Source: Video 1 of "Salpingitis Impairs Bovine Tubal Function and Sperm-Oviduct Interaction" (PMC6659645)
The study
The authors collect oviducts from cows in diestrus immediately after slaughter, grade them as healthy or as mildly, moderately or severely inflamed (salpingitis, by gross appearance and lymphocyte counts), and use live imaging, histology and electron microscopy to compare the tubal lining, ciliary beating, particle transport and sperm behaviour.

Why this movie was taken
It is the live view of the lining of a severely inflamed oviduct, to be compared with a healthy control in another movie. A piece of ampulla was cut open lengthwise, pinned in a dish, kept at about 37.5 °C and viewed from above through a water-immersion objective. The lining contains ciliated and secretory cells and is thrown into folds. Single panel, bright-field, greyscale, no stain or fluorescent marker. Recordings in the study were made at 100 frames per second; the printed clock runs from 0 to 9.988 s. The objective used for this clip (10x, 20x or 40x) is not stated, and there is no scale bar.

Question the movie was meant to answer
What do the surface cells look like, how are they arranged, and what ciliary activity, if any, is visible in a severely inflamed oviduct?

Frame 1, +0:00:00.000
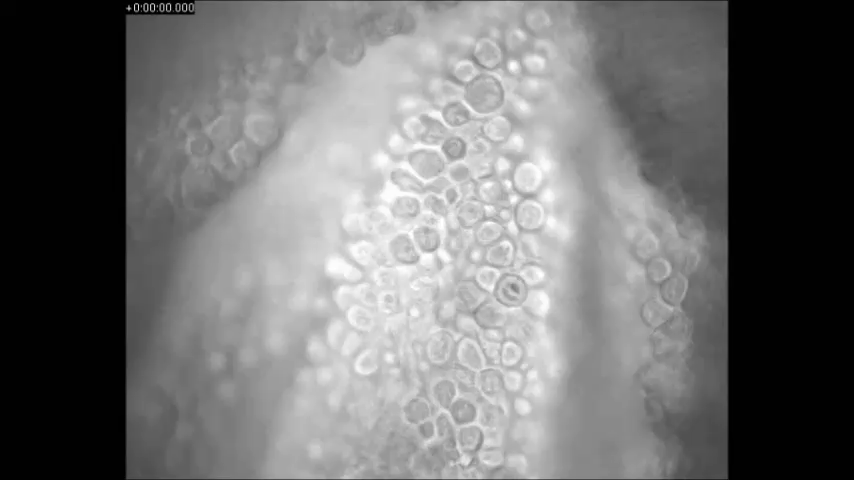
The bovine ampulla is lined by a folded, single-layered epithelium in which ciliated cells drive fluid and help carry the cumulus-oocyte complex, while secretory cells condition that fluid. Normally the two types are packed tightly side by side, so that beating cilia form a near-continuous transport surface. The recording asks what remains of that surface and its motility in severe salpingitis.

Here the epithelium has lost much of its even packing. Along the crest of the central fold, cells bulge into the lumen as rounded or oval bodies of very unequal size; some still press together into polygons, while others stand apart. Similar rounded cells line the edges of the neighbouring folds, so the change is not confined to one patch. Swelling and weakened cell-cell adhesion are probable causes, but secretory cells also protrude in normal diestrus, some bodies could be leukocytes or detached cells, and changes after slaughter may contribute. One round cell holds a dark, slit-like structure inside a ring, perhaps a vacuole, an engulfed body or a ciliary tuft seen end-on.

No continuous ciliary carpet is recognisable. The ragged fringe on one fold edge could be cilia, mucus or debris; a still frame cannot show whether anything beats.

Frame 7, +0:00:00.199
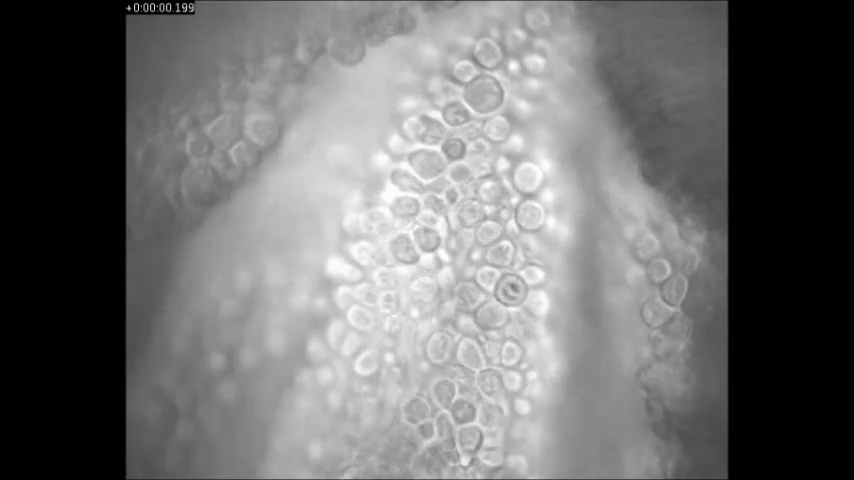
The epithelium stays fixed over this fifth of a second: the rounded cells on the central fold and along its neighbours keep their outlines, contacts and positions. So the tissue is not contracting or drifting noticeably, and no cell is seen detaching.

Small areas between the swollen cells do change, with fine, streaky texture shifting below the ringed cell and in the mid-crest gaps while the adjoining cell borders hold still. Beating cilia on recessed cells are a plausible cause. In other work, oviductal cilia beat some tens of times per second (about 20–27 in mice, PMC3651731), so this interval could hold several strokes. The opening views are softened by compression, so neither a rhythm nor a stroke direction can be read.

A blurred dark shade lies over the oval cell next to the ringed cell at the start and slides about half a cell width off it toward the pear-shaped cell. It probably belongs to a loose body floating above the crest, out of focus. The ringed cell's dark slit keeps its place and form, as an inclusion would. No coordinated wave crosses the fold, so any beating is probably patchy.

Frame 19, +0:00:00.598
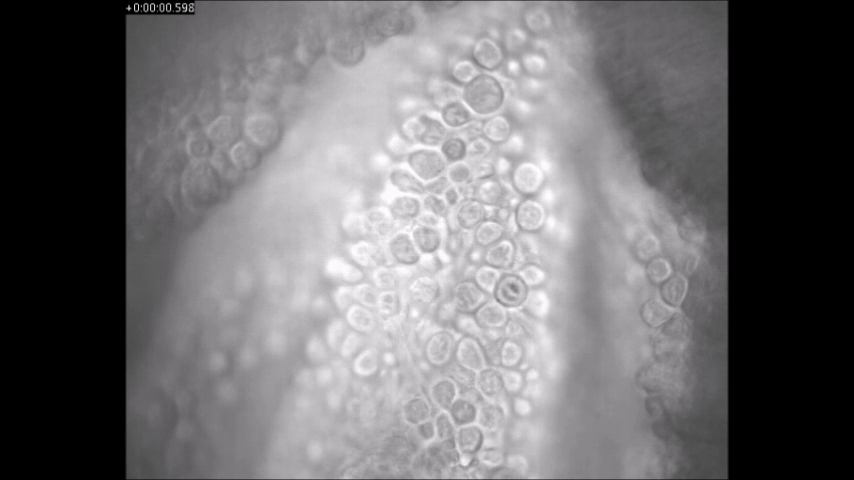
On this fold's crest, motility appears in the recessed patches between the bulging cells. Across these 0.4 s, the rounded cells keep their outlines and neighbours, while fine streaks in the mid-crest gap beside the paired oval cells change repeatedly, from lying roughly along the fold to a more oblique, blurred pattern. Because the change recurs in the same gap while adjoining borders stay sharp, tissue drift is a poor explanation. Short-lived ciliary strokes, probably from ciliated cells sunk between swollen neighbours, fit better, although mucus strands stirred by nearby beating could look similar. Several strokes may fall between the views, so neither frequency nor stroke direction can be read.

The blurred loose body keeps gliding over the crest. Its shade moves about two-thirds of a cell width, into the gap between the pear-shaped cell and its small round neighbour, so fluid just above the epithelium is moving. The darkening of that gap comes from the passing body, not from the cells beneath it.

The slit in the ringed cell keeps its shape and orientation, as a vacuole or engulfed body would and an actively beating tuft would not. No wave passes from one gap to another. If these patches are ciliary, the protruding cells probably interrupt their coupling through the fluid.

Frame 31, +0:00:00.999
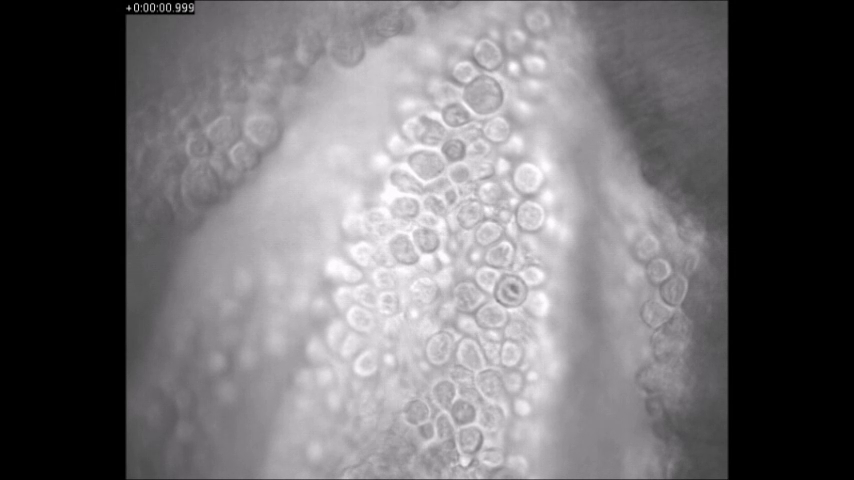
Several separate patches of this fold now look motile, which strengthens the case for surviving ciliated cells between the bulging ones. Over 0.4 s, fine streaks sharpen, tilt and blur again in the gap below the ringed cell and in the wide recess on the other side of the two oval cells. Neighbouring cell borders hold still, so focus drift or tissue movement explains this poorly. Ciliary strokes are the likeliest cause, though moving mucus strands remain possible. Some of the change between the pear-shaped cell and its small round neighbour is the shade of the loose body leaving that gap.

That body crosses the small round neighbour and reaches the bright cells at the fold's edge, covering about one cell width. It stays blurred while the cells under it are sharp, so it floats above them and is carried by fluid moving obliquely off the crest. Cilia below it could drive this flow, but settling or convection in the dish could contribute.

The bulging cells show no moving fringe on their exposed surfaces, consistent with secretory or deciliated cells. Whether the patches beat in step cannot be judged from these few strokes. The slit in the ringed cell varies only slightly, within flicker.

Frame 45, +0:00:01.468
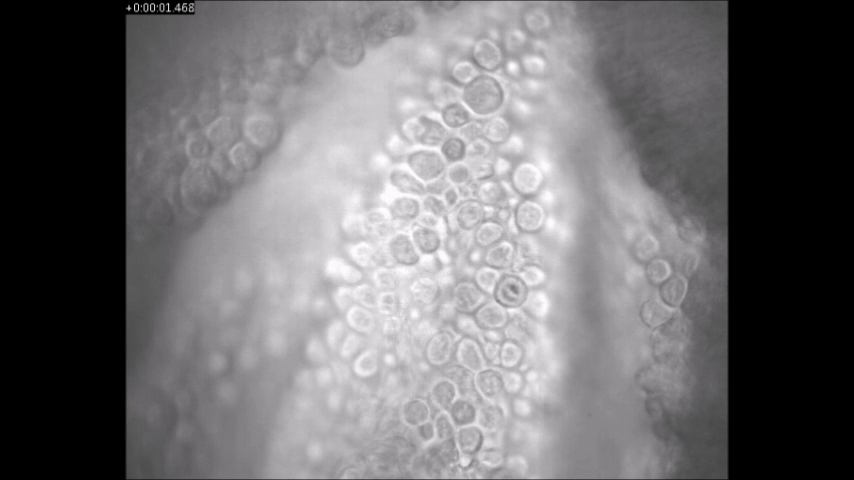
The motile patches keep working at the same sites, which favours an anchored source: cilia on recessed cells rather than mucus drifting past. Over this 0.47 s, fine streaks come and go just below the pear-shaped cell, in the wide recess beyond its oval neighbour, and beside the wedge-shaped cell near the ringed one, while the surrounding borders stay put. The gap between the pear-shaped cell and its small round neighbour now shows its own texture more clearly, partly because the loose body's shade has left it. The rounded outline there may be the apex of a ciliated cell.

The loose body passes the bright cells at the fold's edge and enters the groove, moving about one and a half cell widths, roughly three per second. It is still blurred, so it lies above the plane of the crest cells. The fluid therefore carries material off the crest rather than leaving it there, although cilia cannot yet be separated from convection as the cause.

The bulging cells neither move nor change shape, and the slit in the ringed cell stays put, so it still resembles an inclusion more than a beating tuft. No wave links the patches.

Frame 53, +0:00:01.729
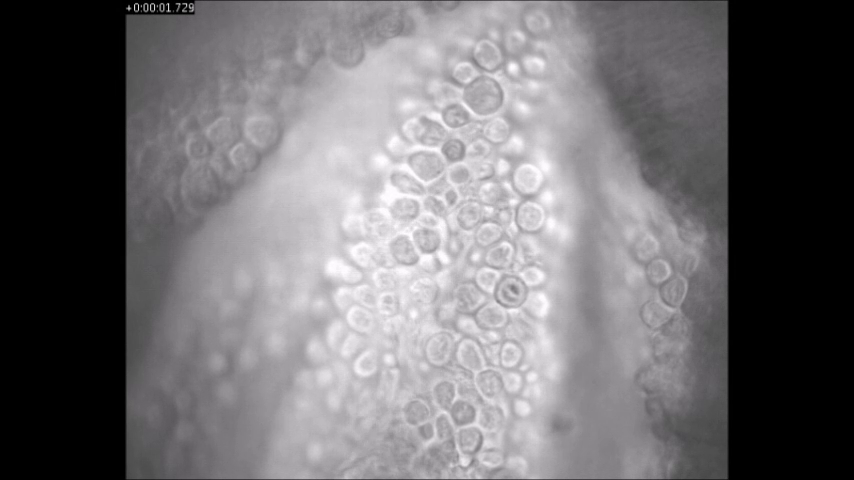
Fluid beside the central fold carries the loose body on into the groove: the blurred dark body, which has just crossed the crest's edge, moves about three-quarters of a cell width in 0.26 s, roughly three widths per second, while the epithelium stays still. It is probably a shed cell, leukocyte or mucus clump. It darkens because it leaves the bright flank and comes closer to focus, so it is also changing depth. Since it was blurred while passing above sharply focused cells, it is probably sinking from above the crest. Settling would explain the sinking but not the sideways travel, which needs moving fluid; cilia or convection in the warmed dish could supply it.

On the crest, the streaks still come and go in the recessed patches, including the wide recess beyond the oval cell. The rounded outline beside the pear-shaped cell gives way again to oblique lines, fitting cilia sweeping across a ciliated cell's apex, though tethered mucus remains possible. The bulging cells and the ringed cell's slit hold still, and no wave joins the patches.

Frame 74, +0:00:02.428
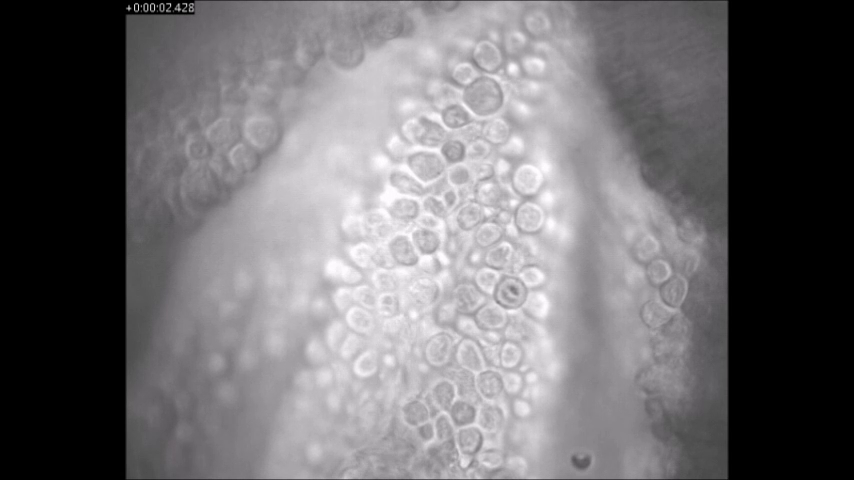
Fluid beside the central fold carries the loose body onward, which makes real transport more credible. It travels about one and a half cell widths in 0.7 s, still obliquely away from the crest, without jerks or reversal but a little slower than when it left the fold's edge. It sharpens into a compact, notched dark body, probably a shed cell, leukocyte or clump. It reaches focus with the crest cells while the groove walls stay blurred, so at this moment it is suspended at about crest height, having come down from above the cells it crossed. Settling alone would explain this change in depth better than the sideways glide. Cilia on the folds could drive the flow, but convection remains possible, and the uterine direction is unknown.

On the crest, oblique streaks still come and go below the ringed cell, and fine lines shift over a rounded outline between the pear-shaped cell and the polygonal cluster, consistent with continued local beating. The bulging cells stay anchored despite the nearby flow, and no coordinated wave links the patches.

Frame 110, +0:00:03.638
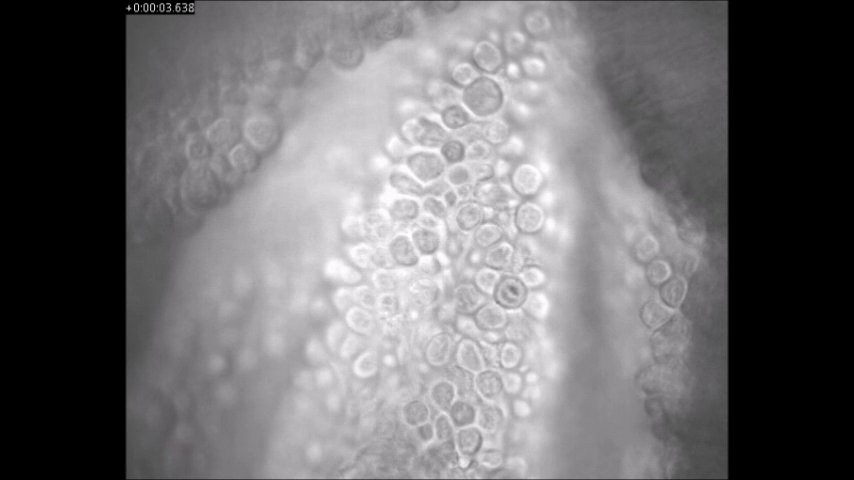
The fluid beside the central fold keeps carrying the loose body along the groove until it leaves the field, about 0.4 s into this interval. It now slows to little more than one cell width per second, about half its earlier pace, and turns to run along the groove. It also passes through focus, from a dark notched body to a pale-centred outline, so it keeps sinking as it goes. It neither turns back nor sticks to the swollen cells on the flank. A weaker current deeper between the folds would explain the slowing. No second particle follows, so one track cannot separate ciliary flow from convection, and the current's later course cannot be read.

With the groove empty, streaks still come and go in the recess beyond the oval cell, between the pear-shaped cell and its small neighbour, and beside the wedge-shaped cell. Activity at these sites therefore does not depend on the passing body, supporting anchored cilia, although tethered mucus remains possible. The rounded cells and their contacts hold still and none is shed. Patches of motility persist within a disrupted surface, without a visible wave linking them.

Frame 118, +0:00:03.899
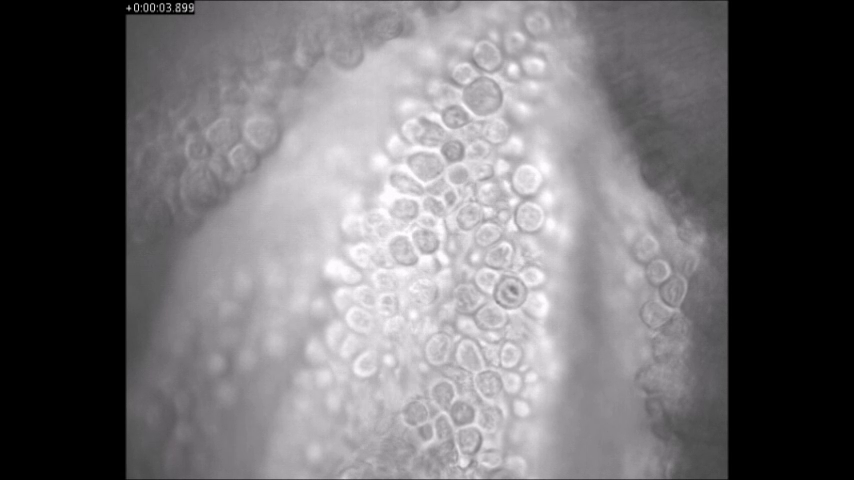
Recessed patches of the crest remain motile while the bulging cells around them stay passive, so the surface still looks like scattered active sites rather than a working ciliary sheet. Fine streaks between the pear-shaped cell and its small neighbour, and below the ringed cell, rearrange within a few hundredths of a second. At the speed of the earlier loose body, a passively drifting strand would barely move in that time, so rapid local forcing, most likely ciliary strokes, fits better. Mucus shaken by hidden cilia could look similar.

In the wide recess beyond the oval cell, granular texture gives way to streaks and then to a faint rounded outline, as if cilia swung off a sunken cell's apex. The sampling is still too coarse to give a frequency or stroke direction.

The swollen cells keep their contacts, the ringed cell's slit holds still, and no new body enters the groove, so whether the current there persists cannot be tested.

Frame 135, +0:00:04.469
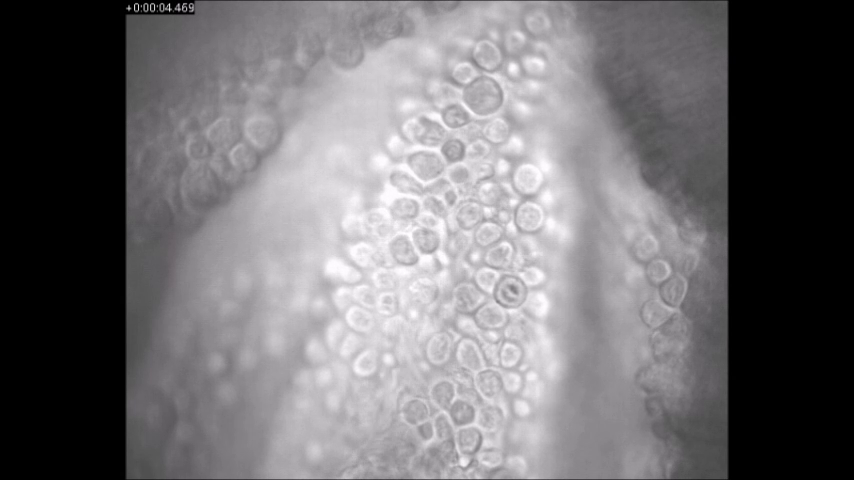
Recessed sites on the crest keep cycling through the same states, as expected if surviving ciliated cells beat in place, while the bulging cells around them add no visible motion. Below the ringed cell, streaks, granules and a rounded outline replace one another from one view to the next, within a few hundredths of a second. In the wide recess, bright granules beside the squarish cell flash on about every 0.13 s and vanish between. So regular a return at one spot is hard to get from drifting mucus and favours cilia, although mucus tethered to them would be shaken at the same rate. At thirty views per second, strokes faster than fifteen per second would appear slowed, so this is not yet the true beat rate. No order of activation between sites is visible.

The ragged fringe on the neighbouring fold's edge alternates between sharp and smeared while the round cells beside it hold still. Its flicker is weaker than on the crest but also repeats regularly, so cilia probably beat there too.

No cell detaches and no new body travels along the groove, so local activity persists without fresh evidence of transport.

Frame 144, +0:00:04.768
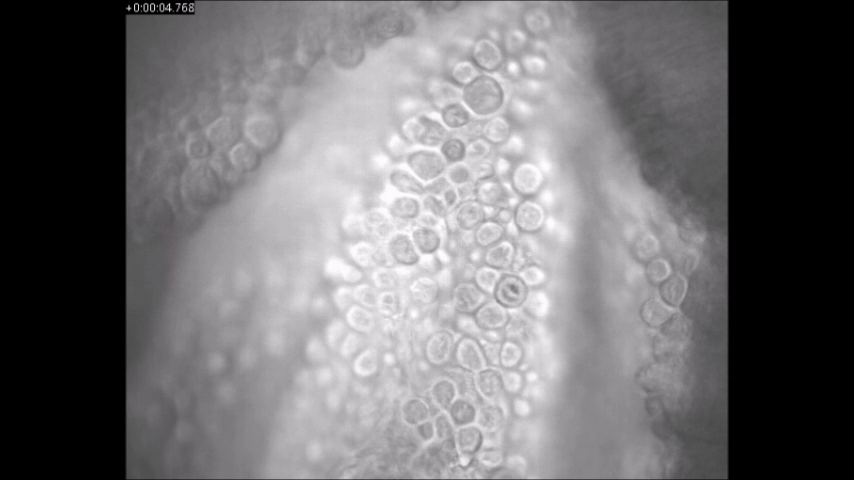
Short-range motility continues in the recesses, and the bulging cells still contribute nothing visible to it. Between the pear-shaped cell and the polygonal cluster, a curved outline gives way to oblique streaks that change repeatedly, while the bordering cells hold still. This fits cilia sweeping over a sunken cell's apex, though tethered mucus could be moving instead.

In the wide recess, bright granules beside the squarish cell flash three times at intervals of about 0.13 s, the last at the end of the interval, with smoother surface between. They may be ciliary tips seen nearly end-on as they swing through focus, or mucus granules thrown up with each stroke; either way something beats under them. The site below the ringed cell changes from view to view without this regular spacing, so the two patches do not appear to share one rhythm.

The ringed cell's slit keeps its place, no cell is shed, and no body enters the groove, so transport remains untested here.

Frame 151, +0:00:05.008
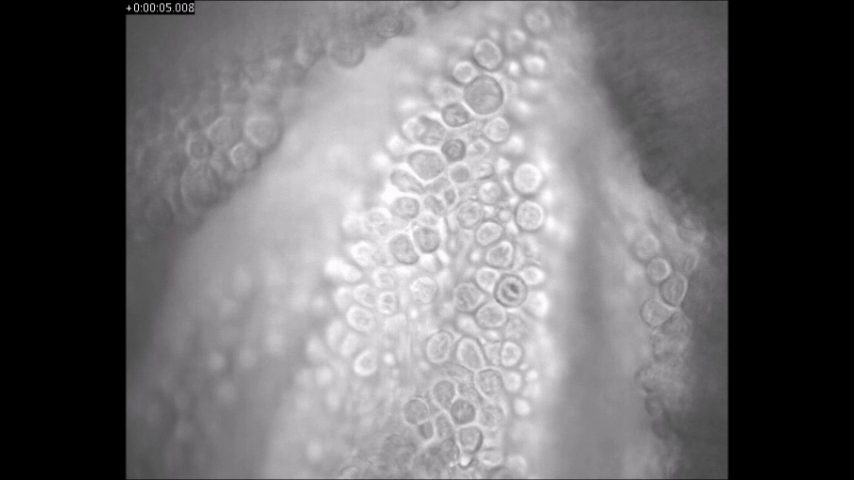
The recessed sites keep switching state too quickly for passive drift. Below the ringed cell, a rounded, granular outline gives way to oblique streaks and reappears within about 0.07 s, just two views. That speed favours beating cilia, but no rate can be taken from it: a pattern returning every second view is at the limit of what thirty views per second can follow, and a faster beat would look the same. Mouse oviductal cilia have been measured at about 20–27 beats per second (PMC3651731), beyond that limit.

Beside the wedge-shaped cell, granules turn into short streaks and then fade into a smoother surface. In the wide recess, bright granules flash once more and are replaced by fine lines along the fold. Such quick loss and change favours ciliary tips over resting mucus granules, although mucus shaken by cilia remains possible.

The bulging cells and the ringed cell's slit stay fixed. No wave joins the sites and no body crosses the groove, so local motility is better supported than transport.

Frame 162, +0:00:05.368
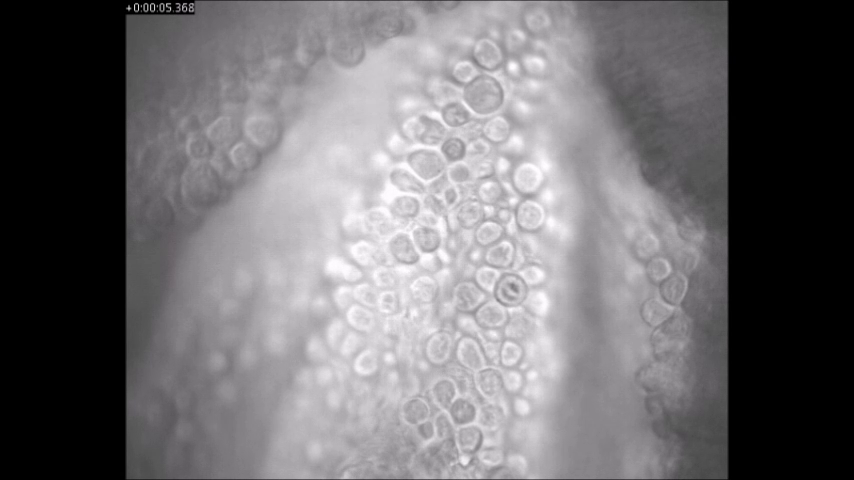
Motility continues both on the central crest and on its neighbours. Along the neighbouring fold's edge, the surface beside the polygonal cells shifts between rounded and streaked texture while the polygonal cells themselves hold still. This edge has flickered at much the same strength since the start, so it is surviving activity rather than a spread from the crest. Its regular repeat makes cilia likelier than loose debris, although mucus stirred by hidden cilia could follow the same rhythm. The fold on the other side flickers similarly along its row of round cells.

On the crest, the site below the ringed cell goes from granular to obliquely streaked and then to a smooth, rounded outline within about 0.1 s. This fits cilia sweeping over one anchored apex, but the states do not recur in a fixed order. In the wide recess, lines along the fold give way to bright granules, probably ciliary tips or shaken mucus.

The bulging cells stay passive and attached, no wave links the sites, and no body enters the groove, so local motility persists with transport still untested.

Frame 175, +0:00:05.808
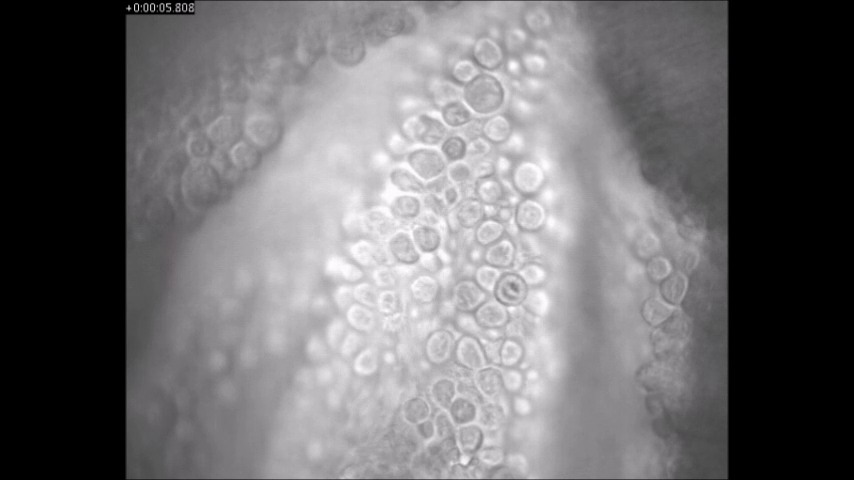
Local motility carries on with no sign of slowing or recruitment, and one site now ties it more closely to a fixed place. In the wide recess beyond the oval cell, bright granules give way to fine lines and a smoother surface, then return as a denser cluster against the same small, squarish cell. Return to that spot favours anchored ciliary tips over passing mucus, although a tethered mucus strand could do likewise.

Between the pear-shaped cell and its small neighbour, fine lines give way to a clear rounded outline, probably a sunken apex exposed as its cilia swing aside. Meanwhile the site below the ringed cell turns from rounded to granular, and fine streaks show beside the wedge-shaped cell. These differing states fit independently beating patches, but the sampling cannot establish their phase.

The bulging cells keep their contacts, the ringed cell's slit stays put apart from slight contrast changes, and no body enters the groove, so transport remains untested.

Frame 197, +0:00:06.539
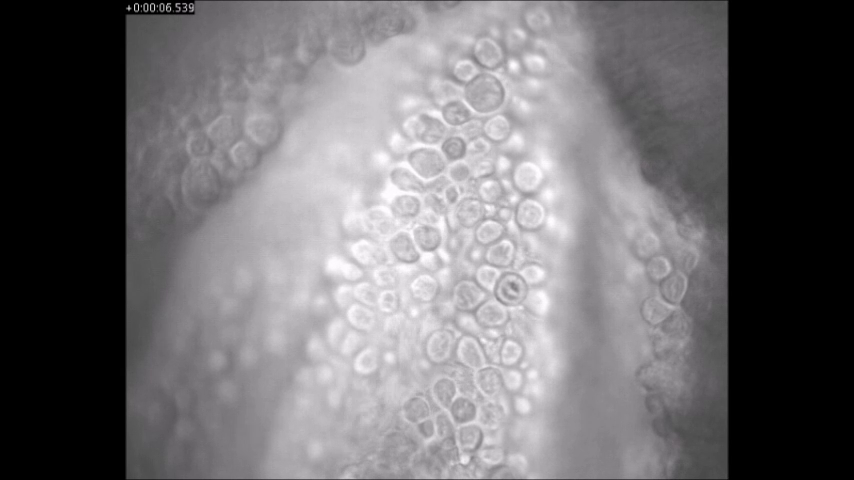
The recessed sites remain active in place, and the gap between the pear-shaped cell and the polygonal cluster is the clearest this time. Its surface passes again and again through fine oblique streaks and a granular weave, changing from one view to the next while the cells bordering it hold their borders. Cilia sweeping over a sunken apex explain this best, though tethered mucus being shaken could look the same.

In the wide recess, the bright granules beside the squarish cell stretch into streaks and are faint in the last view. Since they come and go several times a second, a single faint view does not mean they have been lost. Below the ringed cell, streaked and rounded states alternate without a readable rhythm.

The bulging cells keep their contacts and none detaches. The whole lining has shifted slowly by about a tenth of a cell width since the fourth second, and the round cell beside the squarish one is beginning to look crisper. A slight change in tissue height is the simplest cause; a weak muscle movement or settling of the dish could produce it. The ringed cell's slit varies only in contrast. No loose body enters the groove, so transport remains unresolved.

